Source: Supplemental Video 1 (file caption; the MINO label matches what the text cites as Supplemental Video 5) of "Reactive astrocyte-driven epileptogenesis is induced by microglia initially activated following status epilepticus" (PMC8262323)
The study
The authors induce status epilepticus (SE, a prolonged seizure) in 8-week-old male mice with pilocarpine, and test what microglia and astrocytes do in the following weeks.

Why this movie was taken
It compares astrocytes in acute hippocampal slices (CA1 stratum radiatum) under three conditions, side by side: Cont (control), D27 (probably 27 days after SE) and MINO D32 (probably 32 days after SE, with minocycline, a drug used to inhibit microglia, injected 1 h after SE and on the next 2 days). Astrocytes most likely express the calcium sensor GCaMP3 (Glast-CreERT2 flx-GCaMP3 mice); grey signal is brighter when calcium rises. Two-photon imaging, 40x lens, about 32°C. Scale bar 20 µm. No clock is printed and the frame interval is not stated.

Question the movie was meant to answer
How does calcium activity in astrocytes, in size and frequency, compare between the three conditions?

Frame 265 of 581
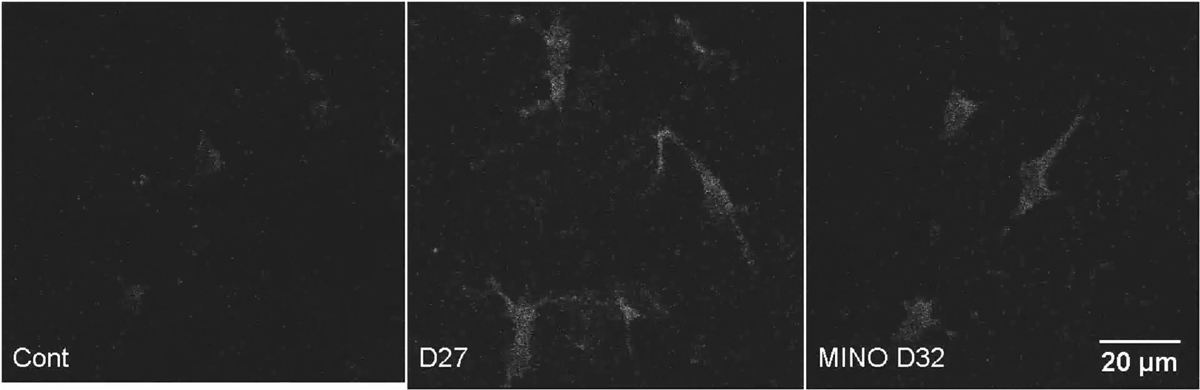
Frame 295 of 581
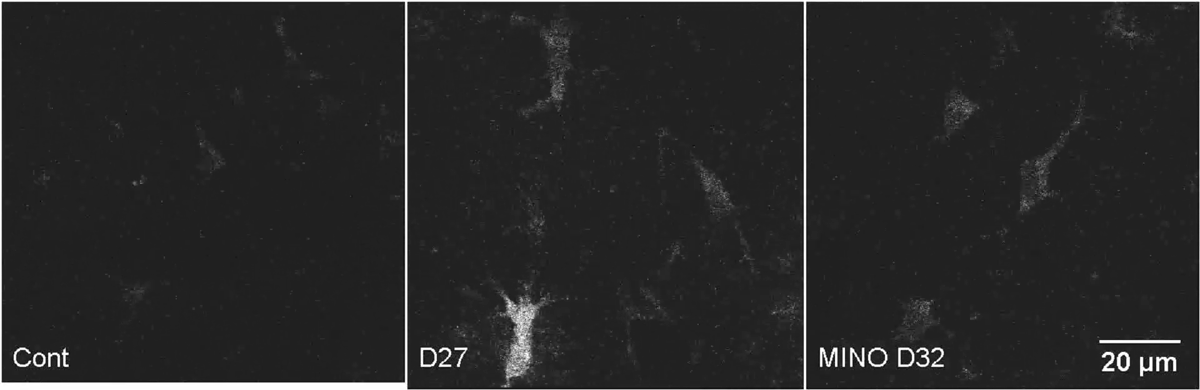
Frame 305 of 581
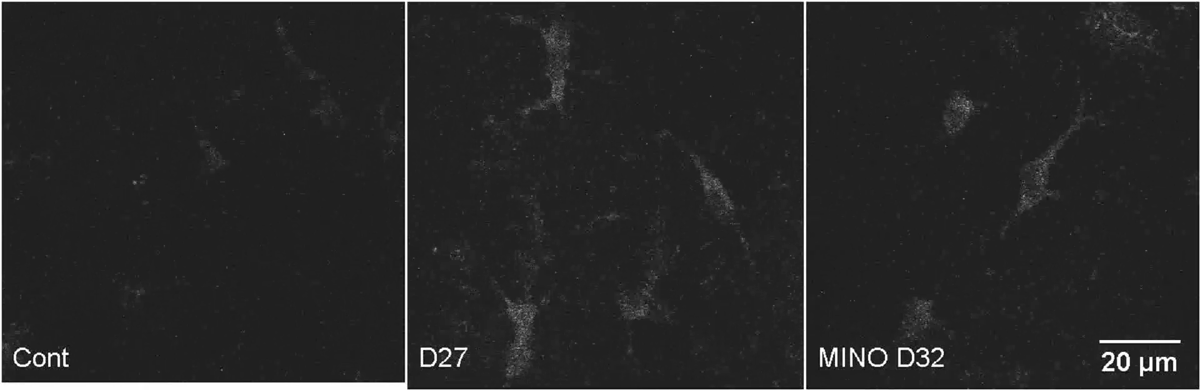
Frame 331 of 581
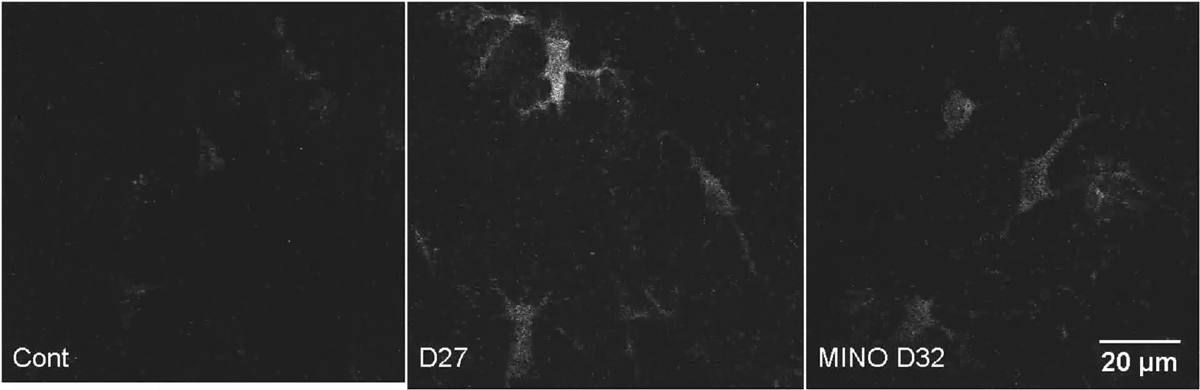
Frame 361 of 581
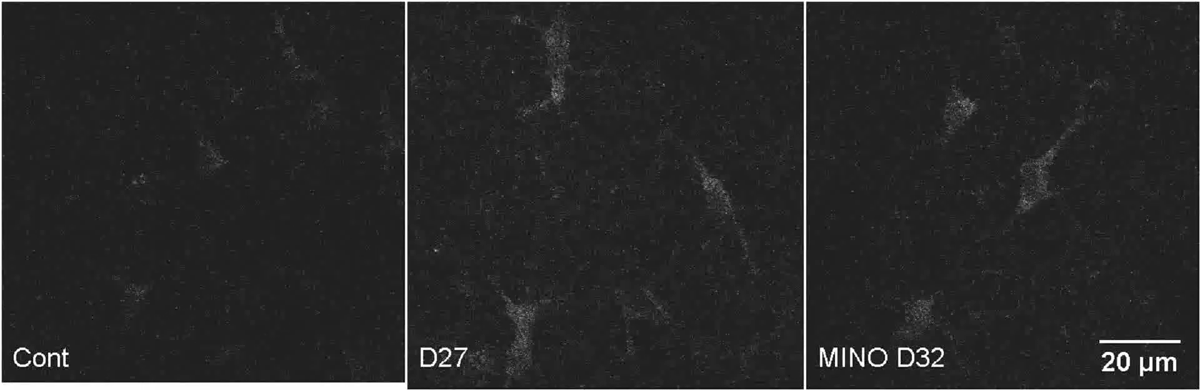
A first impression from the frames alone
One border territory takes part in the events of both thick-branched cells. Seen: a small arbor spot below the upper trunk recurs at the same place at 249, 349 and 445-448, and at 448 a thin process links it to the upper trunk. A second patch about 10-15 µm farther away is bright at 295-305, with the lower cell's large event and a faint linking branch to that cell. The same second location is also lit at about 349, as the upper cell's wave runs outward. Inference: the two arbors may overlap or be coupled there. Established: astrocytes normally occupy largely separate domains, and loss of this separation has been reported in epileptic tissue. Functional sharing of a border zone, without either wave recruiting the other trunk, would be worth showing.

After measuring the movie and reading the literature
Border patch usually lights without either neighbouring astrocyte
Two small spots between two swollen astrocytes light up repeatedly, but the far one clearly joined only 2 of the 5 large events of those cells, about as often as chance gives, so this one film does not show that the cells share a border zone.

The tests that would settle this, a z-stack, two-colour fills and a coupling blocker, cannot be run on this single-plane film, and no control pair of cells was usable. What follows concerns one pair of astrocytes, with five large trunk events.

Astrocytes tile the hippocampus with only slight overlap, and seizure models are reported to increase it. The first reader saw two spots between two thick-branched astrocytes, 27 days after status epilepticus, and proposed that one border zone takes part in both cells' events.

The spots are real. With codec keyframes removed, the near spot P1 has five events and the far patch P2 four clear ones, 7-30 times background variation. Fine structure repeats well in most, though P2's event at 229-236 matches only partly.

The shared-border reading is not supported. P1 goes with the upper arbor: its correlation map fills that arbor and it joins 2 of 2 upper events, although with so few events p is only 0.07. P2 clearly joins 1 of 2 upper and 1 of 3 lower events, as circular shifts predict, and in two of its four clear events neither trunk is active. The same test does find the patch beside the lower trunk, 3 of 3. In the lower-cell event at 286, P2 and the trunk start together, and the gap between them fills several frames later, so the linking branch is late. P2 looks the same in that event and in the upper-cell event at 346, which suggests one compartment lit twice and not two interleaved arbors (inference). The two cells' event maps share 11 um2 at the strictest threshold; larger overlap at lower thresholds includes merging with other cells.

Several measurements go the other way. A region just right of P2 was active in three of five trunk events, from both cells, though not above chance. P2's simultaneous start with the lower trunk has p=0.08. A marginal P2 rise accompanies a second lower event. Onsets step in order across the gap at 102-142, 228-250 and 332-345. With so few events these neither prove sharing nor exclude it.

I favour local microdomains (about 65%), P2 being owned by the upper cell or by an unseen third astrocyte; the paper's histology shows dense labelled neuropil. Ownership and mechanism are untested. Four other movies gave no shared patch but few pairs. The paper measures somata only. Anatomical overlap and non-propagating process events are already in print, so little is left as new.

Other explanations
1. P2 is the upper cell's outermost branch (inside the 65%; about 30% alone). For: ordered spread down the corridor at 332-345. Against: silent in the larger first upper event (1 of 2).
2. P2 belongs to a third, out-of-plane astrocyte (inside the 65%; about 25% alone). For: isolated correlation patch; dense GFP-positive neuropil in S3 Fig. Against: no soma seen. The remaining 10% is undecided between the two.
3. Overlapping arbors of the two cells (about 15%). For: P2r joins events of both cells; z>4-5 maps overlap; overlap in seizure models is in print. Against: 11 um2 left at z>8; the same fine structure at P2 in both cells' events; late linking branch. P2r fine structure was not compared.
4. Coupling across the border by gap junctions or ATP (about 17%). For: after the first upper event, activity steps down x550-585 (half-max 102 at y200, 110 at y220, 123 at y260) and the bridge lights at 127-142; at 228-250 activity moves from a lower-cell process through P2 to P1. Against: bridge is hit within 25 frames of an upper onset in 0 of 2 events; neither trunk is recruited; no drug or dye test.
5. Noise, drift or codec artefact (under 3%): peaks 7-30 SD; fraction beyond z -6 is 0.00003 against 0.03 beyond +6; keyframes removed. Drift was not measured separately.

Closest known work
Nearest opened: PMC8766310 (review): normal domains slightly overlap, and Oberheim 2008 found increased astrocyte overlap in three seizure models. Same: overlapping astrocytes in epileptic tissue; differs: anatomy, no calcium sharing. Oberheim 2008 itself (PMC6670598, id from that reference list) not opened.
PMC11089000 (opened): hippocampal astrocyte process events, some reaching the soma, with substantial local activity that does not propagate. Same: process events without soma; differs: healthy mice in vivo.
PMC6277884 (opened): chronic epileptic rat CA1; cites fast events confined to process microdomains and argues for purinergic astrocyte-to-astrocyte signalling. Differs: no border mapping.
PMC3395023 (opened): spatial overlapping listed as part of gliosis. PMC10572460 (opened): PTZ kindling astrocyte calcium; passages found do not cover domains. PMC8216559, PMC8533159: microdomain reviews, seen in search only.
Left as new: nothing established; only an untested hint of local activity crossing a border.

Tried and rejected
Event-map overlap as evidence of shared territory: rejected, because it shrinks from 1041 to 11 um2 as threshold rises and draws in other cells. Coincidence above chance of P2 or P2r with either trunk: not found, low power. Wave from lower trunk up to P2 at 286-300: rejected, P2 precedes the gap. Keyframe flashes: found and removed. Control comparison: no usable control pairs. Not possible from this file: z-stack, two-colour fills, gap-junction or purinergic block. Not done: fine structure of P2r, separate drift measurement.

